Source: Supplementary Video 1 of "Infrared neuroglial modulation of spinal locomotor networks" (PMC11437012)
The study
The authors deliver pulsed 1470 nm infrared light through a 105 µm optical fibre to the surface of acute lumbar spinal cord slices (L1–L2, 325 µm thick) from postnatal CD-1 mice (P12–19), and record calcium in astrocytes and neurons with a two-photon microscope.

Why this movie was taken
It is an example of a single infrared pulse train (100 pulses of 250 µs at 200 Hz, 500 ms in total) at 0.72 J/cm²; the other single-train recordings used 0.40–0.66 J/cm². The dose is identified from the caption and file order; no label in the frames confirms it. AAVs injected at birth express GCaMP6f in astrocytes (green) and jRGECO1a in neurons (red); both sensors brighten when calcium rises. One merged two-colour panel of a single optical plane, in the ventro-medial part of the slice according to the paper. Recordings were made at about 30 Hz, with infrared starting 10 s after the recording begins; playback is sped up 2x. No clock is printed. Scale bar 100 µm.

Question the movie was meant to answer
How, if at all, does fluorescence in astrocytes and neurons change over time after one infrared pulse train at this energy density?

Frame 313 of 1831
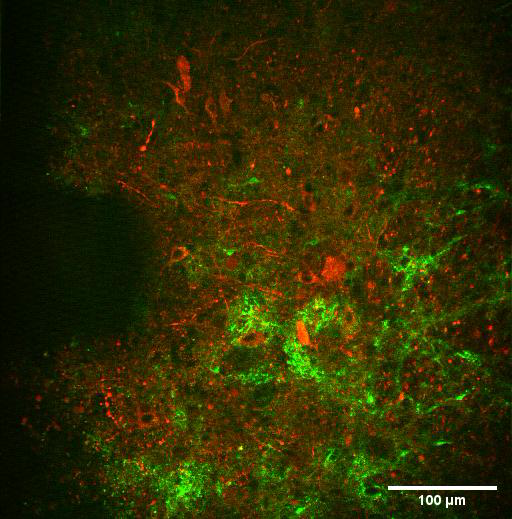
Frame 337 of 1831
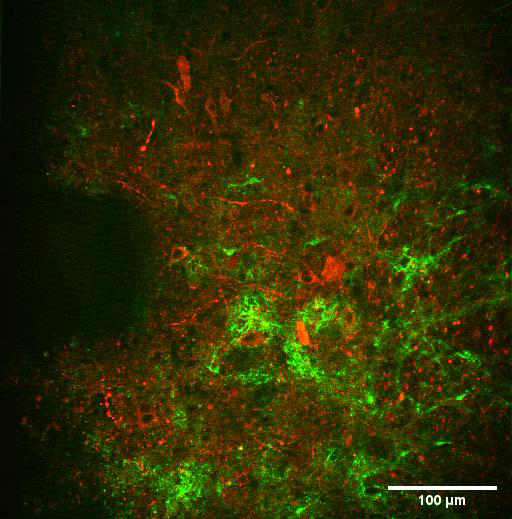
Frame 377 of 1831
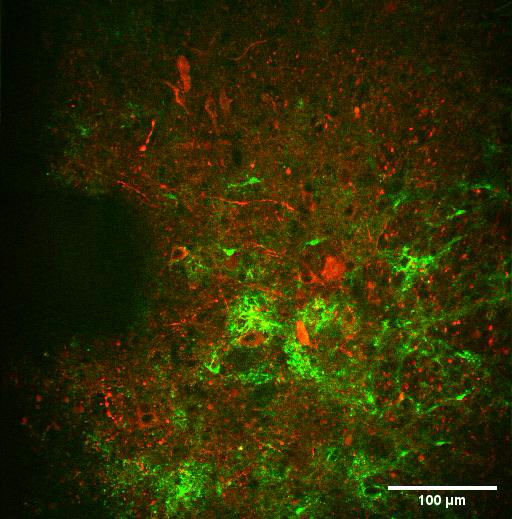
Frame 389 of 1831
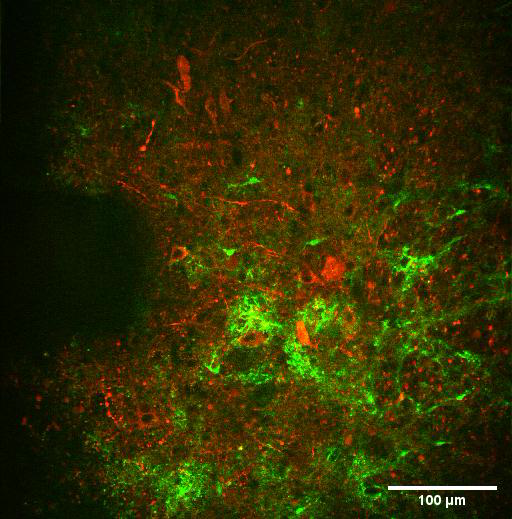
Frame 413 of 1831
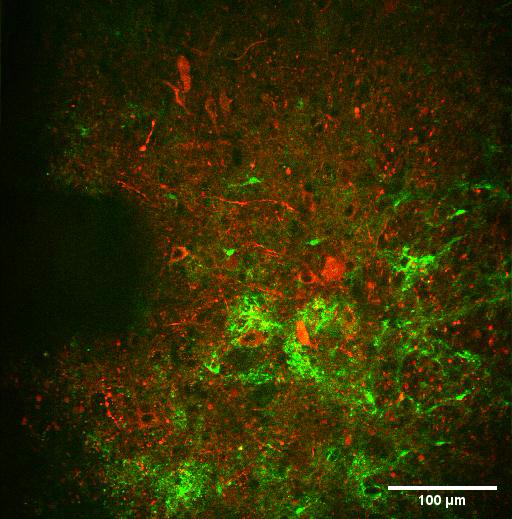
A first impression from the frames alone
One branch signals three times after the train, then falls silent: a possible evoked, damped oscillation. Frames: the branch lights with the shared response (frames 337-413), again around frames 523-575, and again around frames 732-784. It shows no comparable event in the sampled frames from 836 to the end, about 33 s. Only a faint spot is visible there before the train. The notes lean toward a spontaneous origin, but three events within about 17 s of the train followed by a long silence suit a decaying evoked series at least as well. Established: IP3-driven store release can oscillate at intervals of seconds. Inference: the train may have left IP3 raised in this branch, giving release and refill cycles until it was degraded. With n=1 and a 10 s baseline, chance clustering is possible.

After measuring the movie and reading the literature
One astrocyte flashes three times, then falls quiet
After one infrared heat pulse, one small astrocyte really lights up three times within about 15 seconds and then stays quiet, but the flashes do not shrink, only this one of 55 pulse-responding regions repeats in that window, and the same cell flashes strongly only once in a second recording, so background activity is the likelier cause of the repeats.

The tests that would decide cause (sham trains, a long baseline, repeated trains, receptor block) cannot be run on these files. What follows concerns one cell in one recording.

A small astrocyte beside the long upper neurite lights three times after the train, then goes quiet. Soma fluorescence rises 39, 83 and 79% over a baseline scatter of about 1%, and stays within 4% for the following 29 s. Neighbouring tissue is flat and drift negligible. The structure is a cell body with processes, not only a branch.

'Damped' is wrong. Events two and three are about twice the first in the soma and similar to it in the process. The first seems to begin in the process; the later two do not.

The video appears smoothed over about 100 frames, which spreads the half-second thermal dip from 277 to about 377. The train is then near frame 325, and the flashes begin about 1, 6 and 13 s later (model-based).

Did the train cause the repeats? Of 55 responding regions, only this one had two or more events in frames 440-900; 38 of the 42 events then came from regions that had not responded. Event rate did not rise significantly over baseline (p = 0.16 and 0.33). In the other recording the same cell gives one larger evoked flash and no whole-cell repeat in 45 s, though it shows a local rise before the train and a weak one about 12 s after. Spontaneous repeats are known in spinal slices. I favour one evoked response plus two background transients, about 60%.

Evidence against that reading: this cell has no event in the usable 6 s before the train or the last 29 s; events are denser in frames 440-900 than later (p = 0.016; 0.059 at the stricter threshold); and one of four clustering tests reaches p = 0.038. A train-triggered run in this one cell remains possible, about 20%.

The two supplementary files appear exchanged. This recording looks like Fig. 3a at 0.58 J/cm2, while the other shows the sustained rise captioned for 0.72 J/cm2. It should not be read as a damaging dose. Fig. 3a includes the first flash and ends at +4.2 s; none of the seven figures, nor the text read, shows the later two.

A spot 72 um away follows both late events by about 1 and 2.5 s. One pair cannot separate a local wave from coincidence.

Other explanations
(a) Train-triggered run in this one cell, not damped but ending abruptly: about 0.22. For: timing, silence before and after, and the early excess above. Against: 1 of 55 responders; no whole-cell repeat after a larger evoked flash in the other recording (1 of 2 trials on this cell); mechanism untested. The paper's drug data (Fig. 6a) concern evoked peaks and do not test it.
(b) Events 2-3 belong to a local two-cell wave: about 0.1. For: 1 spot 72 um away (327,188) shows the same two late events, peaks 557 and 805 against 525 and 729. Against: lags differ (32 and 76 frames), it follows, nothing between them was found to light, one pair only.
(c) Damped evoked oscillation as proposed: about 0.03; amplitudes contradict it.
(d) Artefact (drift, focus, codec, red bleed): about 0.03. Neighbours flat, shape repeatable; the soma's red rise of ~7-9 levels is about a tenth of the green, consistent with bleed. Smoothing shifts timing but does not make three peaks.

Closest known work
NEAREST OPENED: PMC9006623. Spontaneous astrocyte calcium events in acute mouse spinal slices; in grey matter about half of active regions fire more than once, 0.93 per min in those, duration ~9 s, occasionally involving the soma. Same: repeats without stimulation, at a rate like the population here (0.6-1.1 per region per min). Differs: adult, GCaMP3, longitudinal slices, no infrared. Left as new: only the timing of one cell's run after an infrared train; its 5-7 s intervals are much shorter than that mean rate.
PMC11437012 (source, opened): evoked flash and its spread; no later repeats.
PMC8547100 (opened): slow spontaneous glial events in ventral horn of organotypic spinal slices, mean interval 51 s in control, 31-37 s inflamed.
PMC10060658 (opened): electrically evoked 'oscillating calcium transients' in cultured human astrocytes on electrode arrays; no slice or infrared.
PMC2324058 (abstract only): femtosecond laser starts calcium oscillations in GH3 cells.
PMC3893197 (abstract only): slow spontaneous oscillations in striatal neurons and astrocytes.
Searches found no series in one astrocyte after a single infrared train; open-access abstracts only.

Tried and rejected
Damping: contradicted. Drift, duplicates, background change: rejected. Run of repeats among train responders: 1 of 55, with the same detector finding 55 evoked regions and 4 non-responders with repeats in that window. Early clustering: p = 0.23, 0.13, 0.20, 0.04 over four settings, not robust. Rate rise against baseline: not significant; against later frames p = 0.016 / 0.059, kept as counter-evidence. Whole-cell repeat in the other movie: none; small local events at ~189 and ~690-720. Synchronous network: one credible spot besides the cell and one weak 6-pixel cluster. Not runnable: sham, long baseline, drugs, raw data. Regions were chosen by activity in smoothed, compressed video and some share a cell, so rates and p values are rough.

